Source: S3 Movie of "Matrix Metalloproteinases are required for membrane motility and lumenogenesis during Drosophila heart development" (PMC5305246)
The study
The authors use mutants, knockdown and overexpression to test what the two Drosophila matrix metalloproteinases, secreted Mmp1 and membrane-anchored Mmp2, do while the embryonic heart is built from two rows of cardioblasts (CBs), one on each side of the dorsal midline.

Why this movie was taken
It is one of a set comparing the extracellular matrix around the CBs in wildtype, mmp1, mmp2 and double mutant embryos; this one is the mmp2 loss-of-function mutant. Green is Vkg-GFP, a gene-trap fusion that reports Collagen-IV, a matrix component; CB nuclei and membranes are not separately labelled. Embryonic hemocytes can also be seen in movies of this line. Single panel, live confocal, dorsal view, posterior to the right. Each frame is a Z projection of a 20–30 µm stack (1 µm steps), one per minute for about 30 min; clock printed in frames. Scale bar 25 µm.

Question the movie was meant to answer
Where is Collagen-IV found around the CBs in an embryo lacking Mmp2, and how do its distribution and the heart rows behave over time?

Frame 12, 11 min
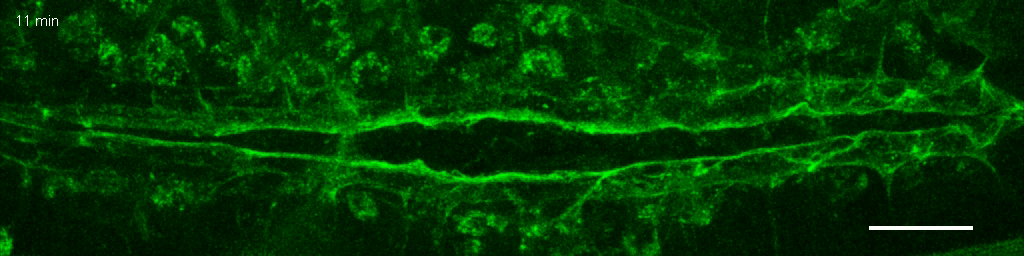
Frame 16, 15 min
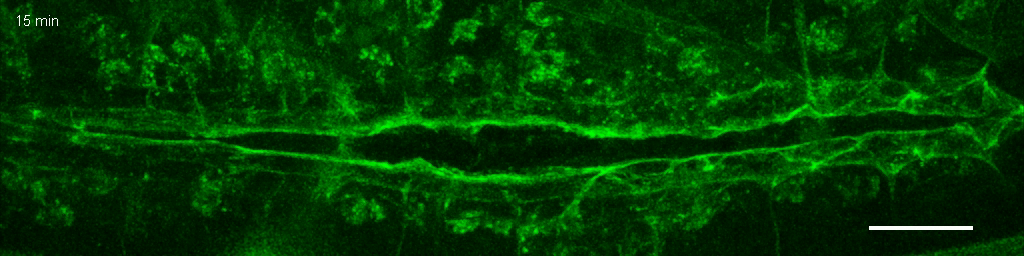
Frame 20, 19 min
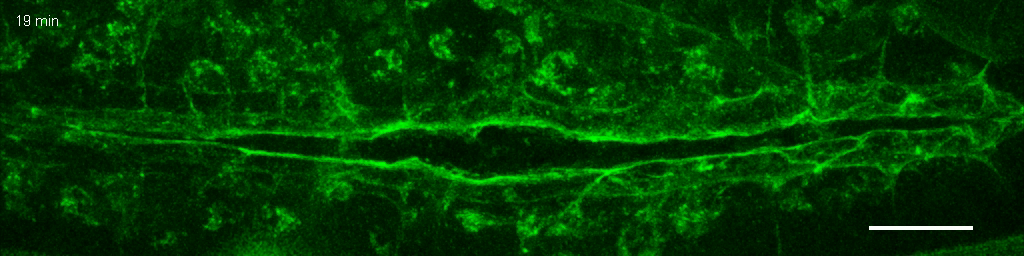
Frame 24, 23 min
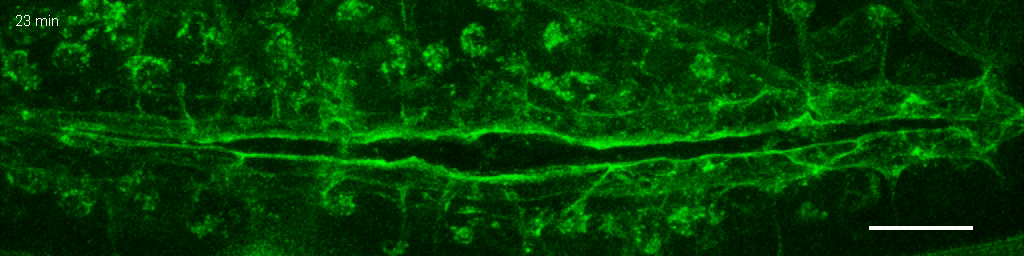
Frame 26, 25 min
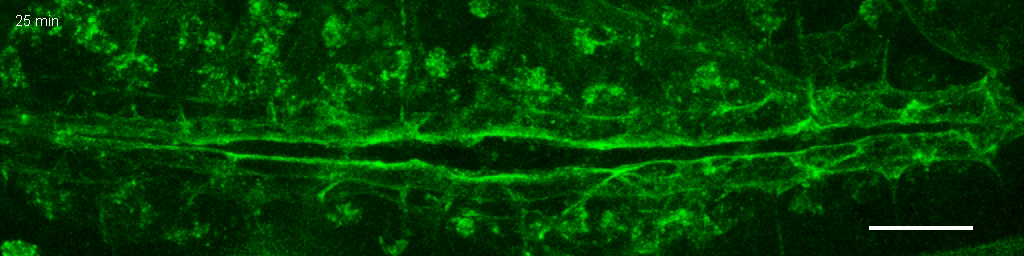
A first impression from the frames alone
A collagen spur grows during the closure standstill and is reabsorbed as closure resumes. Frames: the cable's inner edge roughens by frames 11-12. A spur a few µm long points into the gap and is most distinct in frames 17-20, then shortens and merges with the cable over frames 21-24. The widest gap stands still over about frames 16-22 and closes again afterwards. In frames 12, 19, 20 and 22 the spur looks like a small loop or web around a dark centre, not a solid rod. Inference: it may be a CB protrusion carrying untrimmed matrix, or a sheet partly peeled off the CB face. It could act as a tether or brake released around 21-22 min. The overlap in time is one event and could be chance. A smooth fold in a slack cable would look similar.

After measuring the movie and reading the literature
Brief collagen spur beside a closing heart gap
In one fly embryo lacking the matrix-cutting enzyme Mmp2, a collagen spur about 3 micrometres long stuck out from one heart-cell row while the gap beside it stopped closing for about six minutes, but this happened once and nothing shows that one caused the other.

The movie shows two cardioblast rows closing on the midline in one embryo lacking Mmp2, with collagen-IV marking each row's inner face. The first reader saw a collagen spur form while the widest gap stood still, then vanish as closure resumed.

What could not be tested comes first. S3 has no membrane label and no Z slices, so the spur's content is unknown. There is one spur and one stall in one embryo, so any link between them is untested.

The spur is real. It rises from less than 1 um before frame 10 to 1.7 um at frame 13 and 3.2 um at frame 19, then falls unevenly to 1.0-2.1 um. It is not fully reabsorbed: a shoulder remains. The stall is also real and local. In frames 16-22 the gap hardly closes at x=450-510 (-0.17 to +0.10 um/min), while stretches on either side close at 0.19-0.49. The lower row barely moves, so the upper row carries the event.

Timing cuts both ways. The recess slows from frame 9-10, before the spur is distinct. At the spur itself, closure continued at about 0.5 um/min until frame 16 and stalled only after the spur appeared. The spur still measured 2.1 um at frame 22 as closure resumed. Overlap alone cannot show a brake.

From frame 16 to 19 the tip advances 1.2 um while the recess behind it falls back 0.7 um, only three pixels. I favour, at about even odds, a cardioblast lobe or cell corner outlined by collagen beside neighbours that stepped back. One mmp2 embryo with an actin marker has a similar step with a blunt lip, but the wildtype actin movie also shows projections. The paper reports collagen over the whole apical face without Mmp2, and forward-and-backward stepping is published. Against this, mmp2 cells make fewer protrusions, the stall outlasts a published cycle, and a folded cable would look much the same. A faint strand near the tip is never clearly joined to it.

No clear spur was seen in the other three collagen movies, including the double mutant that also lacks Mmp2. The detector fails in parts of those movies, and reports more slow windows there than in S3. Nothing ties spur or stall to loss of Mmp2.

The source text and figures viewed contain the ingredients but not the event. I rate it a single, real, largely expected event of unproven identity. Collagen with a membrane marker, under 20 s intervals and Z slices kept, would settle what it is.

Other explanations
1. Fold or loose flap of a slack collagen cable, no protrusion inside (about 27%). For: the shoulder stays to f30; the lower cable has persistent bumps and loops at x about 415 and 450-460; the wildtype S1 cable also kinks. Against: the tip advanced in absolute position and sharpened within minutes.
2. Tether or brake holding closure, released about f21-22 (about 10%). For: the stall is confined to x=450-510 beside the spur, its full onset there follows the spur's appearance, and it ends as the spur shortens. Against: recess slowing starts at f9-10, before a distinct spur; the tip leads the row; no continuous attachment across the gap; spur reads 2.1 um at f22 and 1.9 um at f26 while the gap is closing; n=1. The deciding test (cutting the spur) cannot be run here.
3. Contact with another structure in the gap, such as an amnioserosa remnant or strand from the lower row (about 8%). For: a faint diagonal strand in f9-13 and a faint remnant below the tip in f14-19. Against: very dim, never clearly joined to the tip, depth unknown.
4. Projection overlap of separate planes, or noise (about 5%). Against: a protrusion at this site in every frame from f12, changing gradually; overlap cannot be fully excluded without slices.

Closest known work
Nearest opened: PMC5305246 (source). Same: mmp2 embryos, collagen over the entire apical face, slow migration, few protrusions. Differs: no spur or stall described.
PMC13227416 (opened in passages; summarises Balaghi et al. 2023, not itself opened): cardioblasts step forward and backward with myosin waves, period about 1.4-1.7 min, lateral steps 0.7-0.8 um. Same: local retreat of about this size. Differs: no collagen label, faster cycle.
PMC4068974 (opened in passages): Vkg-GFP around the dorsal vessel in laminin and collagen mutants. Differs: no migrating-edge spur in the passages read.
PMC10335704 and PMC3305622 (search results only).
Left as new: one description of a collagen spur at the edge of a locally stalled gap.

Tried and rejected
First contour detector gave false spurs up to 15 um and was discarded. The ridge-based detector finds the S3 spur but errs in S1 (double cable, x about 615-650), S2 (hemocyte in the gap) and S4 (weak cable). It also gives more low-speed windows in S1 (0.204), S2 (0.195) and S4 (0.434) than in S3 (0.034): partly the same errors and narrower or slower gaps, but it gives no sign that stalls are special to mmp2. Late f25-30 speeds at x<435 are contaminated by lost edges and ignored. Full reabsorption rejected. My earlier statement that the order of events argues firmly against a brake was withdrawn: at x=450-480 the full stall follows the spur. Search for the Balaghi paper by title did not return it.

